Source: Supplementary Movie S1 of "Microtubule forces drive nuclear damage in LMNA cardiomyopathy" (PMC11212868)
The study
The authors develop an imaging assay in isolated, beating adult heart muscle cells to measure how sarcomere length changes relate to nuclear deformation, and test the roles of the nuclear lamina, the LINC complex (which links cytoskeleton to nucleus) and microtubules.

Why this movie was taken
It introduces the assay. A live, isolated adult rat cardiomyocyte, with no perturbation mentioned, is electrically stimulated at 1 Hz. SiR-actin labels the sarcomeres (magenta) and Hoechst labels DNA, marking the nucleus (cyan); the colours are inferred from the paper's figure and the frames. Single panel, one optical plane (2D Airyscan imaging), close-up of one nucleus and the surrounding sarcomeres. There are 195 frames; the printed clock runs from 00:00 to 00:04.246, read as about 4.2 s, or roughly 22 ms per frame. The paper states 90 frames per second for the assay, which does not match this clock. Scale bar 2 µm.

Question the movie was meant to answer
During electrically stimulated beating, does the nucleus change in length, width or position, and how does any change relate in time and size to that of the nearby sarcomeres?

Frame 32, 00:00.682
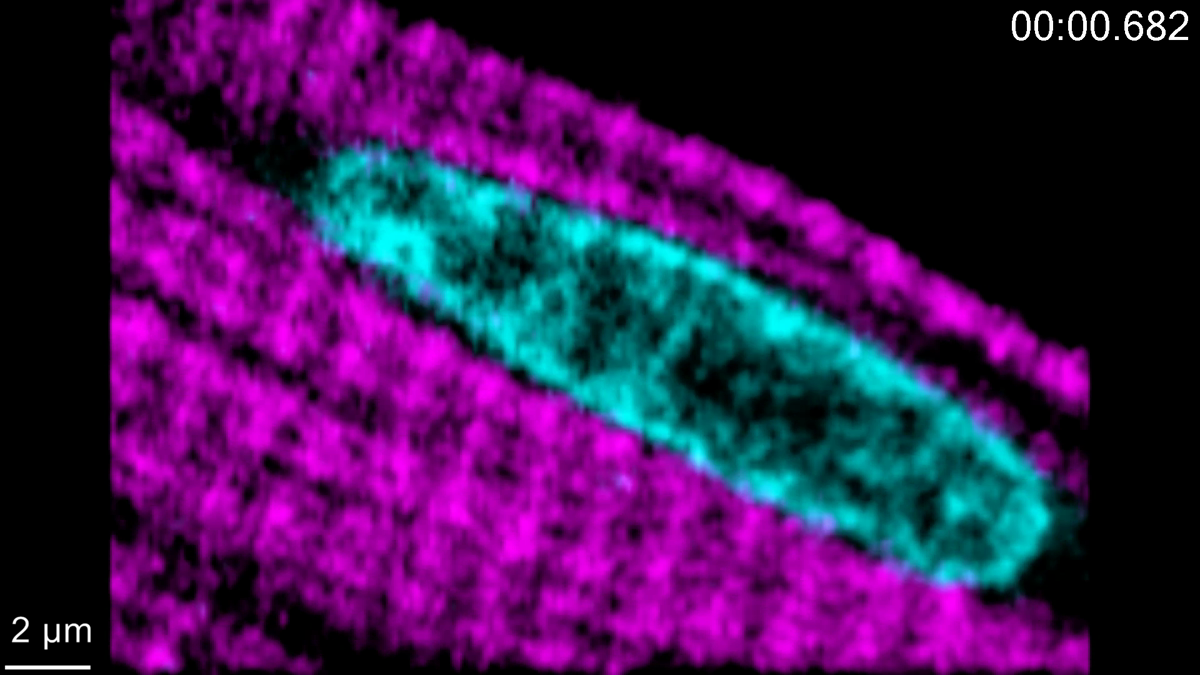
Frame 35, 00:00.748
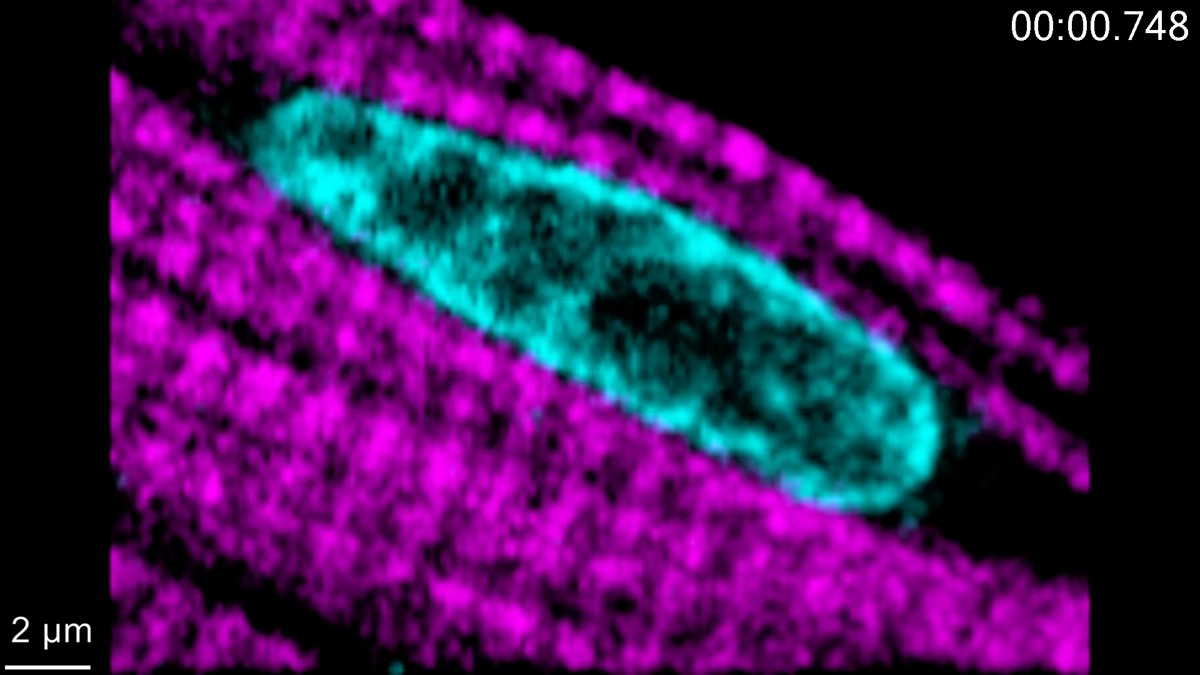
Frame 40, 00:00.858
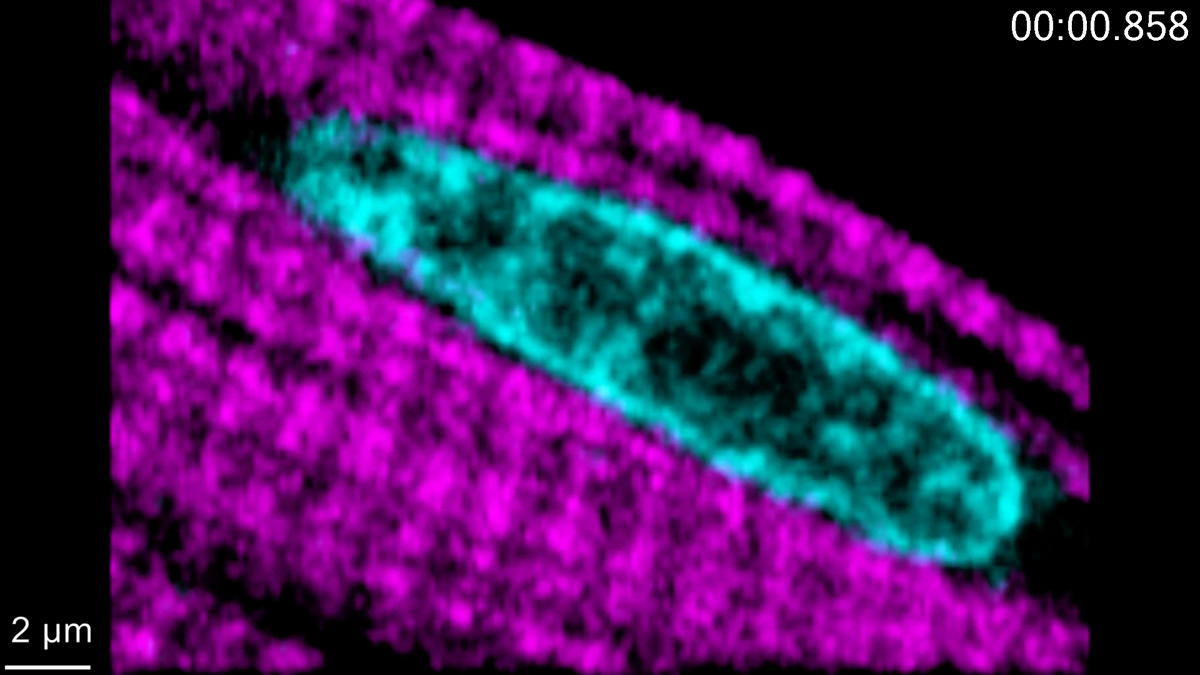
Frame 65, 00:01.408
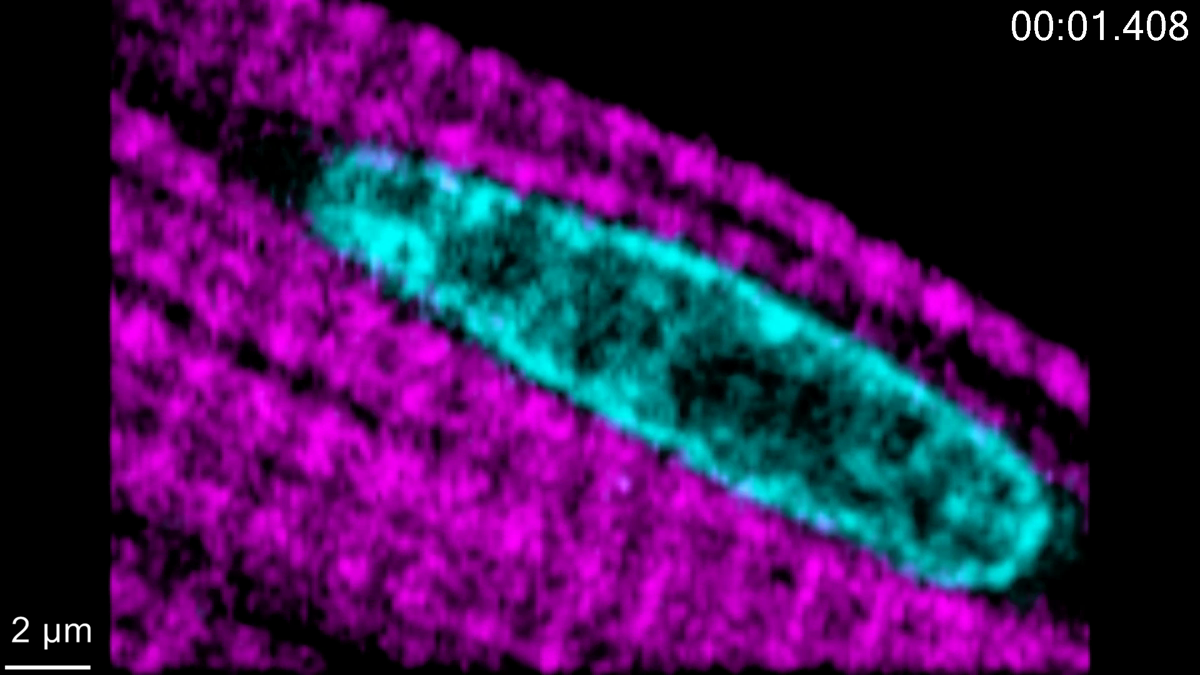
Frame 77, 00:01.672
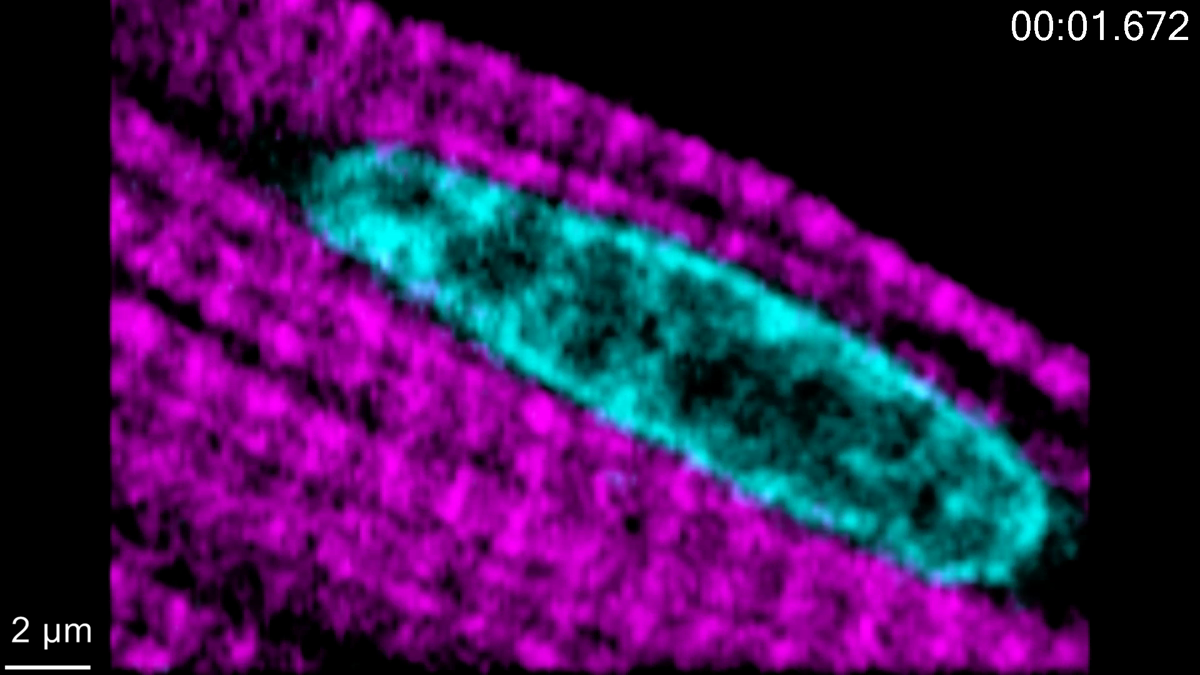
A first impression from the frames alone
Local strain runs ahead of nuclear transport in every part of the beat, so length and position trace a loop. Seen in all four beats. At onset the trailing pole moves about 1.2-1.3 µm and the leading pole only 0.3-0.4 µm. Transport then continues 0.3-0.7 µm while nuclear length is already near its minimum. On relaxation, length recovers by about 0.84-0.86 s (and one period later each time) with 0.5-0.9 µm of displacement left. That remainder drains over 200-300 ms with both poles moving equally. If all sarcomeres followed one time course, the pole displacements would keep a constant ratio (about 0.6 at peak). Instead the ratio runs from about 0.3 at onset to about 1 in the tail. Line scanning biases the loop in this direction during fast motion, but tail motion is far too slow for it to matter. Uniform residual strain would leave the nucleus roughly 0.3-0.4 µm short at the start of the tail, which should be measurable. Inference: sarcomeres beside the nucleus may activate and relax earlier than those between it and the cell's stationary point, or cell-substrate drag may hold back whole-cell return. The perinuclear region would then be mechanically out of phase with the rest of the cell.

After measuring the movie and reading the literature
Heart nucleus timing loop, about half scanning delay
In one beating heart cell (four beats) the nucleus seems to shorten and re-lengthen before it is carried along and back; about half or more of that head start comes from the microscope drawing each frame line by line, and about 9 to 12 milliseconds, roughly half a movie frame, remains even with the largest possible correction, for a reason this movie cannot show.

What could not be tested comes first: scan direction was never rotated, the cell ends and stationary point are out of view, there is no calcium signal, and there is one cell with four beats. The cause of any true lead is therefore untested.

A contracting heart cell carries its nucleus towards wherever the cell stays still. How far the nucleus travels depends on all the sarcomeres in between; how much it shortens depends on those beside it. If all share one time course, shortening plotted against position retraces a line. The first reader saw a loop.

The loop is in the pixels in 4 of 4 beats. At frame 33 the poles had moved 0.25 and 1.24 µm; at frame 41 both were 0.50 µm from rest. Texture registration shows it in DNA and actin, with apparent leads of about 33 and 22 ms.

About half is the microscope. Rows are drawn in turn and the nucleus lies obliquely, so its right pole is drawn later. Scanning should shear the image in proportion to speed, reversing sign between contraction and relaxation; it does, in 4 of 4 beats and both channels. Synthetic movies without any true lead reproduce that shear and 50-70% of the nuclear and 39-59% of the actin lead.

The rest does not go away. Even a scan filling the whole frame, with a sharp contraction onset, leaves 9.6-12.0 ms in the nucleus and 8.9-11.4 ms in actin, 4 of 4 beats each. A synthetic 10 ms lead is recovered as 10.3-11.3 ms without scan delay, and with a full-frame scan reproduces the measured leads closely. So the loop does not close on correction, one of the reader's refutation tests. Against this: the residual is half a frame, and differs by about 3-4 ms between upper and lower actin.

The tail counts against the reader. Actin is still 0.34-0.59% short while displacement drains, 51-74% of proportional, and in beat 2 the tail slope is fully proportional. Length has not simply recovered first. The paper's sarcomere traces also end slowly.

Are sarcomeres by the nucleus early? Within the field the far half led more in 3 of 4 beats, with one reversed and large scatter. That is not a demonstration. Drag on the cell remains equally open.

Movie S2 cannot test this. The paper plots strain against strain, not position, and the Methods passages read mention no scan correction. The nearest paper opened reports non-uniform sarcomere motion in paced adult cells, without nuclei.

Conclusion: a real loop, about half scanning delay; a residual lead of 9-15 ms in one cell is probable, its cause unknown.

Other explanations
1. Perinuclear sarcomeres run earlier than those towards the stationary point (first reader). For: residual in actin as well as nucleus. In-field test mixed: residual at full scan was larger in the right (far) half in 3 of 4 beats (right 10.7, 25.1, -2.5, 16.5 ms; left 8.1, 7.7, 8.0, 11.6 ms), but the right half is noisy (R² 0.92-0.94) and beat 3 goes the other way. The quadratic strain term is about what scanning predicts (a check and my calculation). About 0.25.
2. Drag or slow rigid sliding of the cell delays transport. For: displacement in the tail exceeds what residual strain predicts in 3 of 4 beats. Against: nothing direct; ends out of view. About 0.35.
3. Remaining scan or sampling error explains the whole residual. For: sub-frame size. Against: survives maximal scan fraction and sharp onset, 4 of 4 beats. About 0.25.
4. Channels acquired one after the other. Excluded: lag -0.03 to -0.05 frame, about 1 ms, 4 of 4 beats.
5. Focus change. Seen in the nucleus from about frame 88; cannot make the loop in beat 1 or in actin.
6. Segmentation error. Excluded: texture registration gives the same loop.

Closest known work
Nearest opened: PMC13307558 (full): paced adult mouse cardiomyocytes, about 20% of sarcomeres stretch while most shorten, with similar local calcium. Same: non-uniform sarcomere strain in one paced adult cell. Differs: no nucleus, no transport, no lead time.
PMC13574337 (opened, passages): stem-cell-derived heart cells with asynchronous, largely stochastic sarcomeres. Differs: cell type; no nuclear transport in the passages read.
PMC9013801 (opened, passages): sarcomere length variability depends on contractile state in guinea-pig cells. Differs: length spread, not timing.
PMC11212868 (source, opened): same assay; strain against strain, not against position.
PMC13289718 (abstract only): rolling-shutter distortion in scanning instruments; same artefact class.
PMC10355805: tried, not in the open collection.
What is left as new: a residual 9-15 ms lead of local strain over nuclear transport in one cell, and the size of the scan bias in this movie.

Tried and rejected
My earlier reading that the loop is mainly artefact was too strong: simulations of all four beats put the scan share at 50-70% (nucleus) and 39-59% (actin), and the residual survived. First actin registration failed from a mask error, fixed in a check. A sharp contraction onset as the source of the residual: tested, does not remove it. Upper/lower shear difference: explained by region shape. Residual at full scan is larger in upper than lower actin in 4 of 4 beats (9.5-12.5 against 5.5-9.0 ms); exploratory, unexplained, and a reminder that the residual is uncertain by several ms. Left/right gradient: 3 of 4 beats, noisy, not claimed. Channel offset excluded. S2 not informative. Beat 2 nuclear tail discarded for drift.

